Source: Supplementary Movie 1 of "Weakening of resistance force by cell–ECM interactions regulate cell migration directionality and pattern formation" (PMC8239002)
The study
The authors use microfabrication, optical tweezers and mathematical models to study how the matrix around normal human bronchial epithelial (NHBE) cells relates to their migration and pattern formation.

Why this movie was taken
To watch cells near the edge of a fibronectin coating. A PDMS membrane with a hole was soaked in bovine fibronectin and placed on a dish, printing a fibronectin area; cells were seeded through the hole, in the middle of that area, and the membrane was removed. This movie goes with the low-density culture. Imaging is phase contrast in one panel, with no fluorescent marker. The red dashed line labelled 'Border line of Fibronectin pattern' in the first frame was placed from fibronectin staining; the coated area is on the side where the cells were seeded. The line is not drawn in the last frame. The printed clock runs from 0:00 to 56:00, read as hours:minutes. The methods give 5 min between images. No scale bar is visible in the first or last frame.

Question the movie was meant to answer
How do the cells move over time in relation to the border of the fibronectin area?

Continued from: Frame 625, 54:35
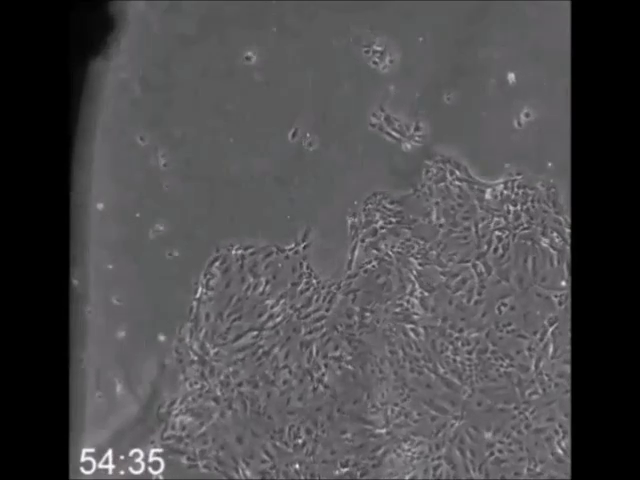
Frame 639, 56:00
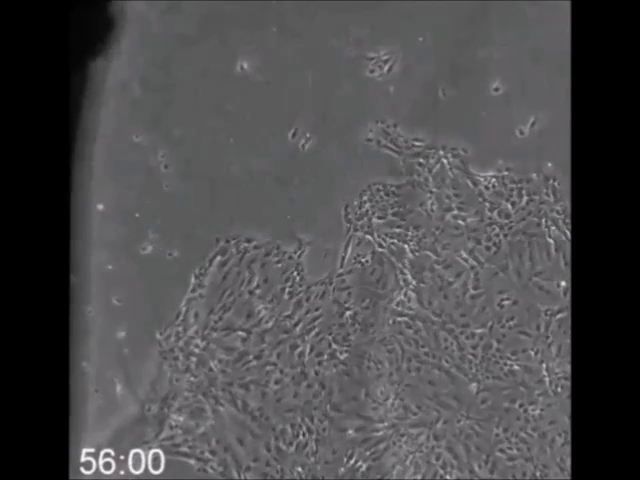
The bronchial sheet ends the movie by capturing the larger cluster ahead of it, so its front gains ground by fusion as well as crawling. The advancing corner closes the gap by about 55:00, and by 55:30 cells join the two, leaving the cluster as an arm held on a narrow neck. Elongated cells then converge on the corner in an inverted V. New cadherin junctions probably let the arm and sheet pull on each other, although crawling toward the contact could align cells the same way. The taut file along the concave margin shortens as the corner broadens.

The column's outer flank slopes outward toward the fused side colony, its spike shrinks, and stretched cells still line the persistent notch. One bright outlier darkens by 55:30, probably re-spreading, while the outermost cluster withdraws to about one cell diameter inside the original border.

Cohesion thus repeatedly recovers scouting cells and clusters. The sheet itself ends still seven to nine cell diameters short, so its own response to the edge is untested, while the scouts that reached the edge are all inside it.

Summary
Bronchial epithelial cells on fibronectin balance two tendencies: integrin-based spreading and crawling carry them outward, while cell–cell adhesion and contraction probably pull them together. From 0:00 to about 1:25, round singles and small clusters flattened. By 3:10 they had gathered into cords and bridges, and until 7:00 weak links snapped while islands rounded up. At least two outlying cells divided between about 4:00 and 7:50. From about 8:30 spreading and fusion took over, giving by 19:40 a sheet with long, parallel cells and a separate colony ahead. The sheet captured that colony by 25:00, stretched and nearly lost a link at 39:30, then healed most of the split by 47:30. Its main front hardly advanced from 27:40 to about 41:00, then halved its distance to the border by 56:00, annexing a cluster at about 55:30. Throughout, single cells and small clusters scouted farther than the sheet. The molecular roles are inferred, since nothing was labelled.

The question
Scouts moved up to the border, stopped or slid along it, and came back; the sheet never got there. The line drawn at 0:00 can be carried forward on stationary dish marks, to within a fraction of a cell. Cells began about nine cell diameters inside. A single cell came within one diameter at 21:40 and turned back; another lingered that close at 31:25–34:05. One cluster's margin lay on the line from about 40:20 to 43:00, slid sideways and withdrew; a second did the same around 52:50. I saw no cell body clearly beyond it. The main sheet ended seven to nine diameters short. Repeated stopping at one line supports confinement by the coating, probably through weaker integrin grip outside, but the contacts are few, and contraction or chance could explain each one. In the paper's companion movies, a dense sheet passes a membrane's former edge where no fibronectin was printed, whereas at a fibronectin border it flattens along part of the line and bulges slightly past it elsewhere. The barrier may thus be real but leaky.

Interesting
First, scattered cells formed straight cords within about three hours. Neighbours may sense each other's pull through the matrix, or simply collide and stick. I am sure of the pattern, unsure of the cause. Tracking cells before contact, with traction imaging and E-cadherin or myosin II inhibition, would separate these.

Second, two clusters that reached the border slid along it before withdrawing. Their leading cells may lose grip beyond the coating while neighbours pull them sideways, or the clusters may merely have been rounding up. I am fairly sure of the movements, less sure that the edge caused them. Live fibronectin labelling with many tracked encounters, compared with a uniform coating, would test it.

Third, departed groups rejoined the sheet: the side colony touched by 47:30 and fused by 51:30, and the larger forward cluster was annexed near 55:30. Both moved back, but the sheet also spread to meet them. They may be attracted, repelled by poorer surface, or turning at random. I am confident of the fusions, not of attraction. Repeating this on uniform fibronectin, with the sheet removed or left in place, would distinguish these.

